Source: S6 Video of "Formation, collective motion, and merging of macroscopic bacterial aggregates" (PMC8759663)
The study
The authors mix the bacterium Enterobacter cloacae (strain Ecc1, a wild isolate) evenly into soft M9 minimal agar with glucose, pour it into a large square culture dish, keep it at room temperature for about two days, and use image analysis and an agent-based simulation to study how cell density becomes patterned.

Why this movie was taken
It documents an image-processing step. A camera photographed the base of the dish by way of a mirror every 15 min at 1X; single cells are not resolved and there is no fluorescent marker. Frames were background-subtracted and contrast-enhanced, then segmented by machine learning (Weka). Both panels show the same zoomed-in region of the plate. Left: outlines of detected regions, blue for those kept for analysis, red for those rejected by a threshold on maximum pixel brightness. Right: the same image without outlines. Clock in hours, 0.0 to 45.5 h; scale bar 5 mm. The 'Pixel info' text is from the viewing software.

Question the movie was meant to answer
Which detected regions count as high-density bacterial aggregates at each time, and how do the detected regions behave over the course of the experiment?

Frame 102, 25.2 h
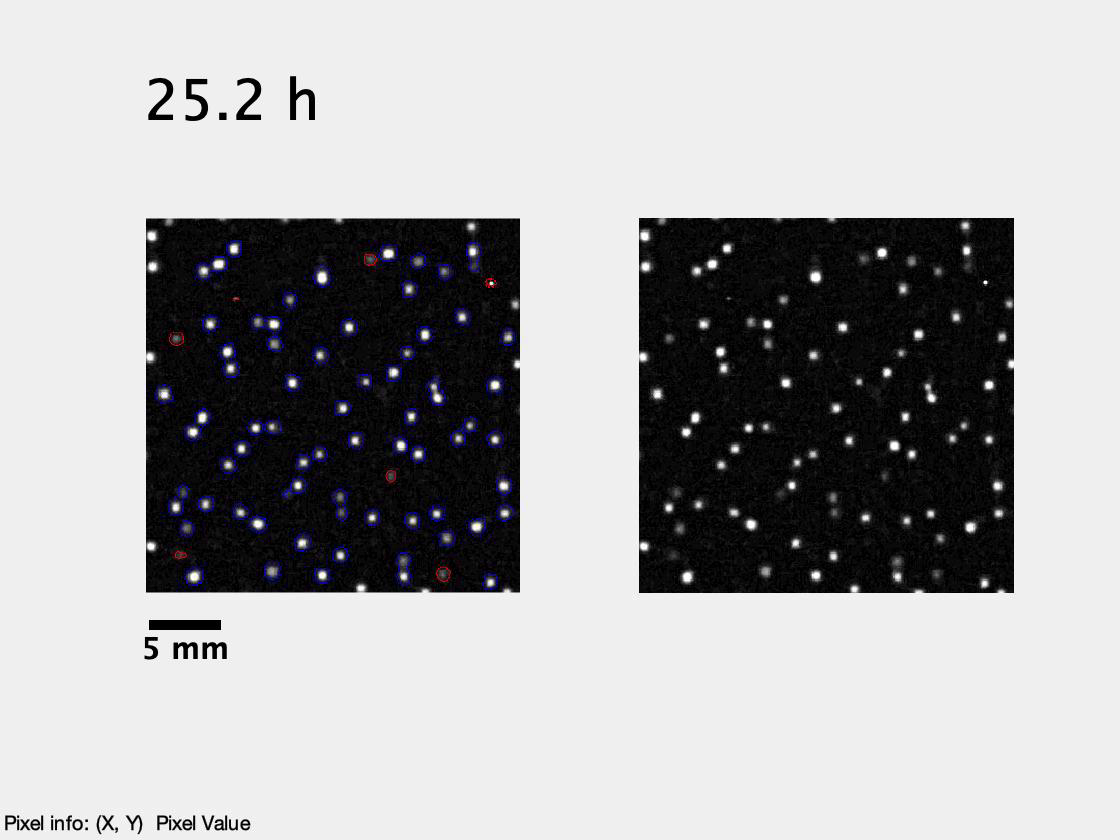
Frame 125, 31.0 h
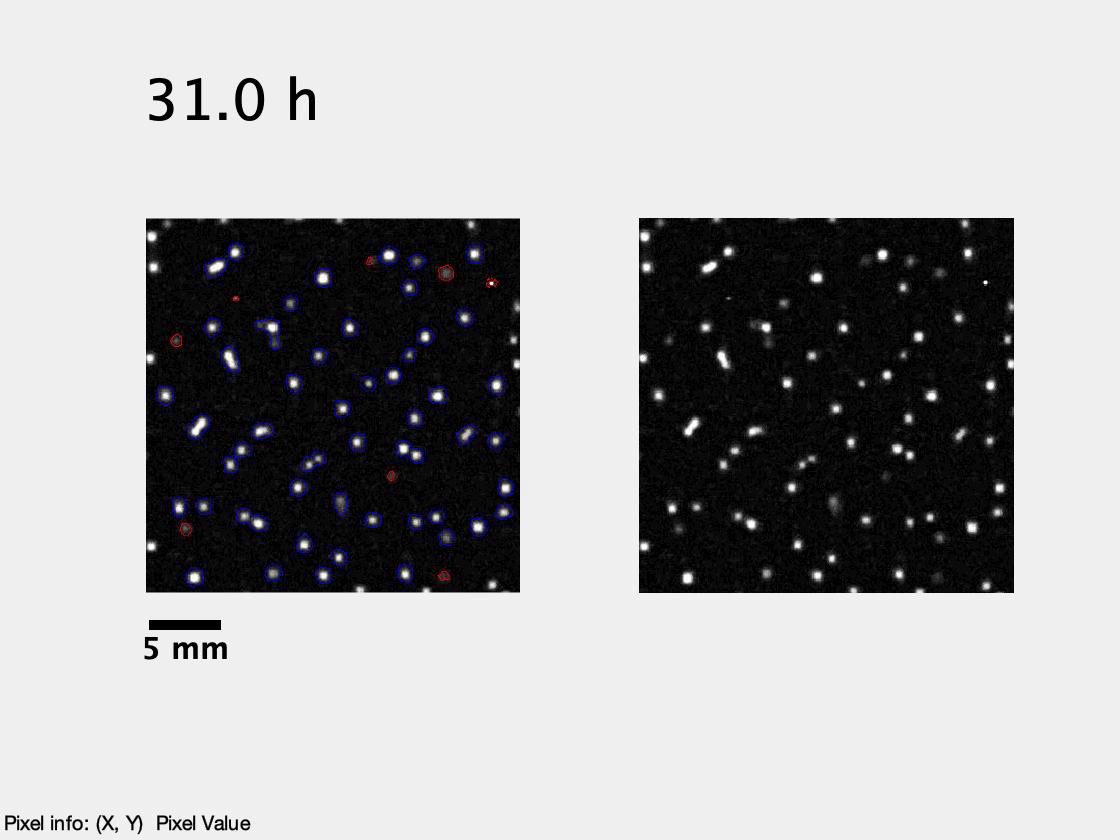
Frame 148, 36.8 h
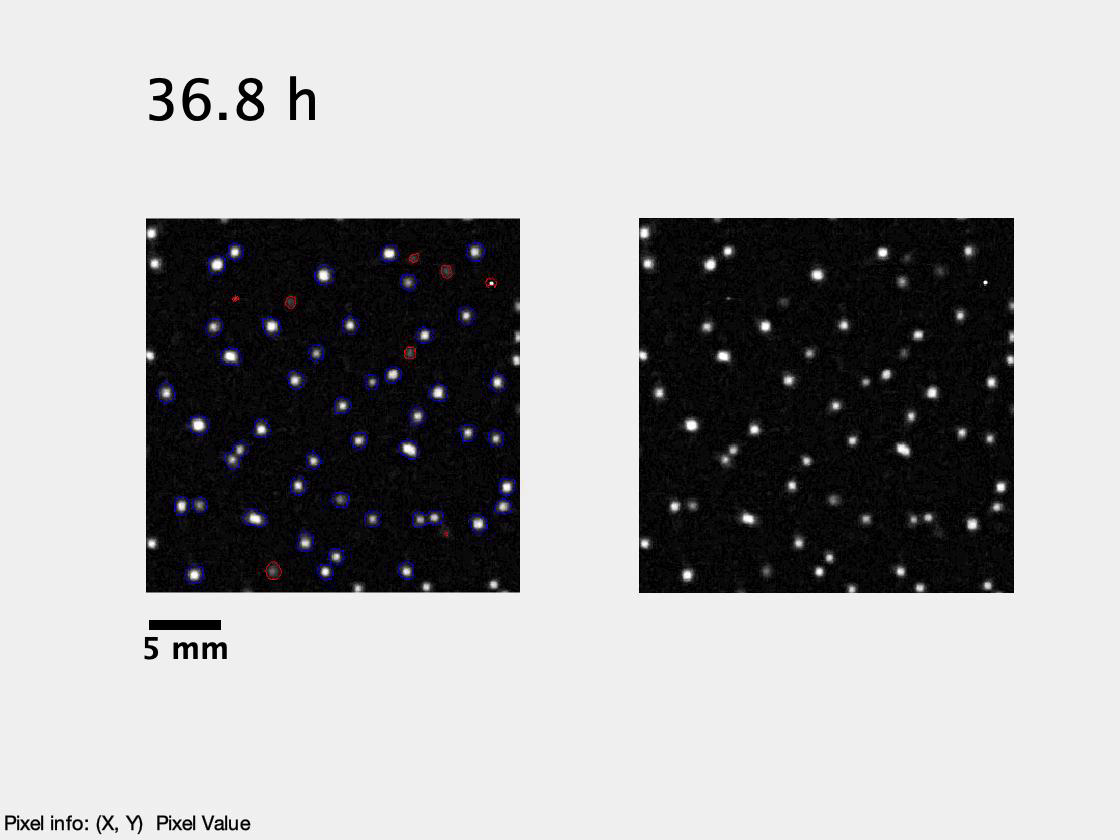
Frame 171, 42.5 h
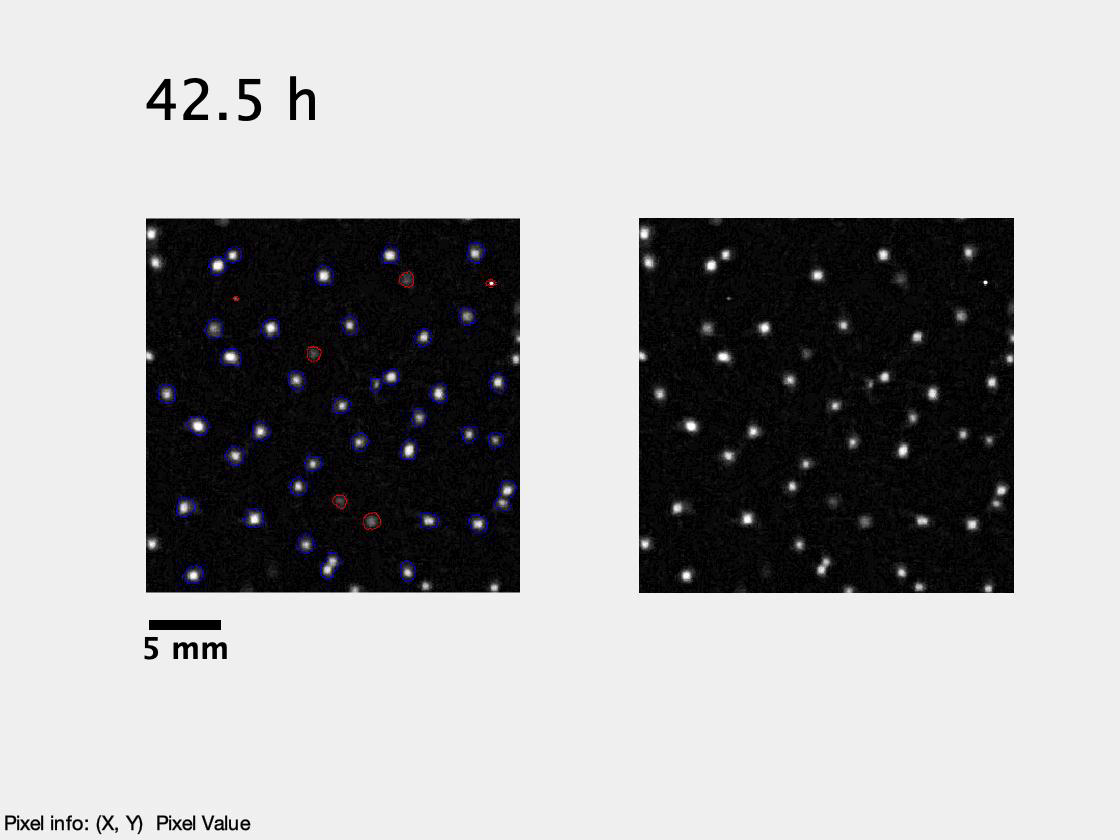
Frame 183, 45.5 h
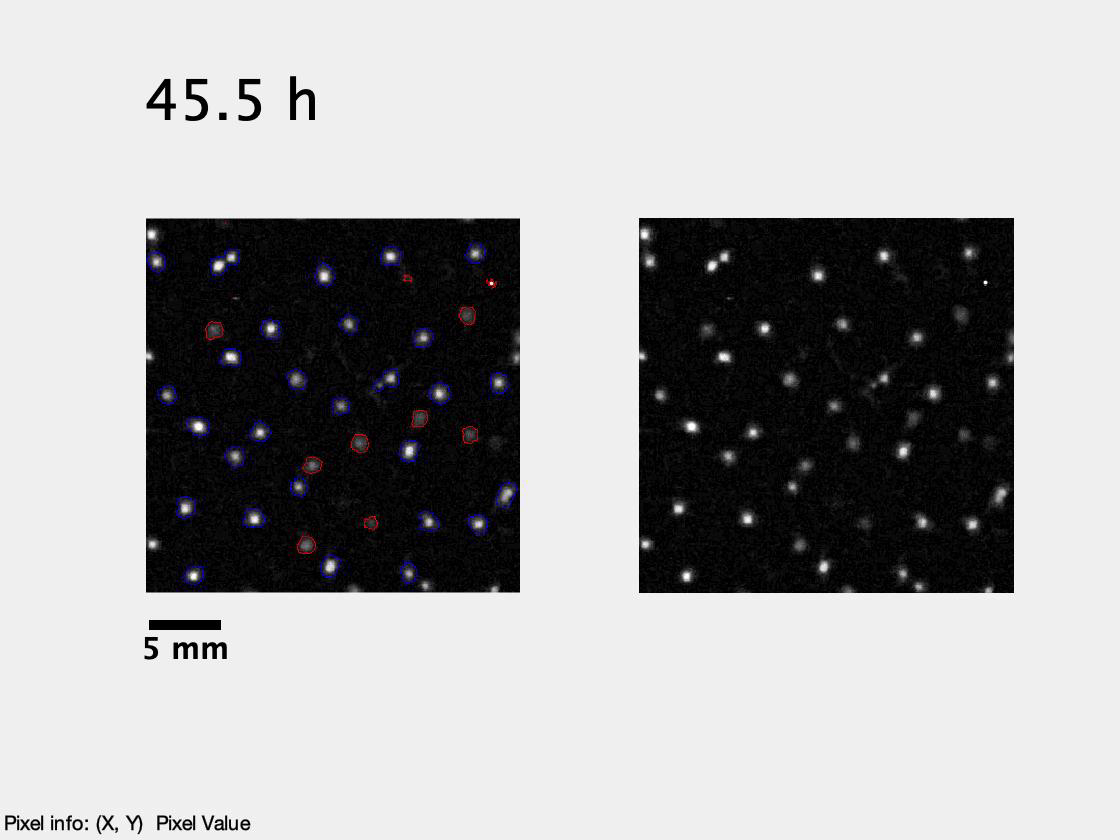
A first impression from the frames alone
A small weak aggregate travels as an intact spot toward a brighter neighbour for about 20 h without being drained or dispersing. Seen: my rough readings from the contact sheets put the gap at about 2.0 mm at 25 h, 1.5 mm at 37 h and 1.0 mm at 45.5 h. Nearly all of the displacement is in the dim partner (roughly 0.9 mm against 0.2 to 0.4 mm), which stays compact and separate throughout. The notes say that weak neighbours are absorbed by fading, and that similar pairs shift symmetrically. This pair does neither. It also outlives several aggregates that looked brighter. Inference: the larger aggregate may set an asymmetric attractant field that moves the small one bodily while still stabilising it, so drift speed would depend on the partner's mass. That would distinguish collective migration from one-way cell exchange.

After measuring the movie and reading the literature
Small bacterial clump drifts into brighter neighbour while fading
One small clump of bacteria crept about 1 mm toward a brighter clump over 20 hours, kept its brightness for about 11 of them and then lost nearly half; this fits the ordinary clump-merging that the source paper already measures.

What could not be tested comes first: with no labelled cells and no unprocessed images, the movie cannot show what pulls a clump, or whether cells travel with it or are replaced. Everything below about this pair rests on one pair.

Bacteria in this plate gather into millimetre-sized clumps that creep and sometimes fuse. The first reader picked a small dim clump that seemed to travel intact toward a brighter neighbour for 20 hours, and proposed that the neighbour both pulls and stabilises it.

The motion is real. The gap closes from 2.06 mm at 25 h to 0.86 mm at 45.5 h, against specks that stay still, and the whole-plate movie shows it too. The dim clump makes 65-74% of the approach, not nearly all.

The clump is intact for only part of the journey. It keeps its full signal from 25 to 36 h, then retains 54% by 44 h, against a median of 83% for other clumps. A wisp and a bridge appear near the end. In the whole-plate movie the two are one blob by frame 188, shortly before the area dissolves. The bright partner shows no visible gain.

In the reader's favour, of 20 clumps of similar brightness this is the only one still separate at 44 h. But it was chosen as a survivor, and seven of the others probably merged. Against stabilisation, a second weak clump began nearer the same bright neighbour, moved away and faded. That control is imperfect, since it had another neighbour beyond it.

A general size rule is not shown. Among pairs chosen because they approached, the dimmer moved more in 75 of 115 (S2) and 194 of 315 (S1). Close pairs chosen without that condition gave 59 of 124 and 312 of 610, and receding S2 pairs gave the same bias, 20 of 27. A weak brightness-ratio correlation in this movie (rho 0.22, overlapping data) does not overturn this.

The source paper covers the ground. This pair's accelerating approach fits its 46 merger curves. It relates acceleration weakly to the other clump's area, finds no consistent speed advantage for the smaller, shows dim clumps ending in a bright one, and explains movement by cells joining and leaving. Its simulation has the weaker partner draining before it joins. The filmed field coincides with an analysed region.

I conclude that this is most likely an ordinary unequal merger. What remains is one brightness curve suggesting travel first and drainage later.

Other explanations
1. The larger partner both pulls and stabilises the small one (about 7%).
FOR: the target is the only 1 of 20 brightness-matched spots still separate at 44 h, and it kept 1.00 of its signal to 36 h. Speed toward the nearest neighbour correlates weakly with partner/self brightness in S6 (rho 0.22, p=0.002, 189 overlapping observations). Acceleration vs area of the other clump in S11 Fig, rho 0.31, p=0.002. S6 mutual pairs, frames 102-146: dimmer moves more in 8 of 8, p=0.008. Approaching pairs: 75/115 in S2, 194/315 in S1.
AGAINST: a second weak spot nearer the same bright spot recedes and fades (it also has a bright clump on its other side, so this is one imperfect control). Final loss exceeds the median. Unselected close pairs: 59/124 and 312/610. Receding S2 pairs also show the dimmer moving more (20 of 27; median -0.184 vs -0.052 mm), so the approaching-pair bias is at least partly selection and noisier small spots. In S1 receding pairs the bias is weaker (52 of 92, p=0.1), so some real asymmetry among approaching pairs is not excluded. S12 Fig shows no consistent sign.

2. Drainage with only an apparent centroid shift (about 5%). AGAINST: separate compact peak moves with dark space between to at least 37 h; no signal loss to 36 h; synthetic centroid pull 0.002 mm at 1.3 mm gap, 0.09 mm at 0.95 mm, on a similar tracker. FOR: bridge and loss at the end.

3. Chance drift of a mobile small spot that happens to point at the neighbour (about 8%). FOR: null in unselected pairs. AGAINST: smooth quadratic closing; bright spot also moves toward it after 37 h.

4. Camera drift or display artefact (under 1%). AGAINST: fixed specks; same motion in S1.

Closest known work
PMC8759663 (source, opened): nearest. Same plate and region; slow accelerating approach, weak dependence on the other clump's area, no consistent rule that the small one moves more. Left as new: only the brightness time course of this one weak partner (steady, then loss), not a new behaviour.

PMC6098138 (opened, keyword passages): same species, clumps of nearly immobile cells; passages concern spatial arrangement, not pairs.

PMC3789734 (opened, keyword passages): simulated E. coli with secreted attractant; spots coarsen to one, nutrient-sensing spots are mobile and re-merge; nothing on unequal pairs in the passages.

PMC4607978 (opened, keyword passages): tumour-cell clusters approach and join through a diffusible attractant; different organism, same class of explanation.

PMC5056481 (E. coli AI-2 autoaggregation): seen in search only, not opened.

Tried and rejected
Small-moves-more as a general rule: present in approaching pairs, absent in unselected close pairs, and also present in S2 receding pairs, so not claimed. S6 mutual pairs 8/8: one of several windows, 8 pairs. S2 windows overlap in time, so its pair counts are not fully independent. Survival beside a bright partner as evidence of stabilisation: the same-neighbour control failed to survive. Halo pull on the centroid: too small above 1.1 mm. Frame 78 is a contrast outlier (median 22 vs 9), skipped in main tracks. S1 positions after frame 174 discarded: the tracker collapses onto one peak. S3-S5 videos not opened: clump edges or simulation, no comparable pair.

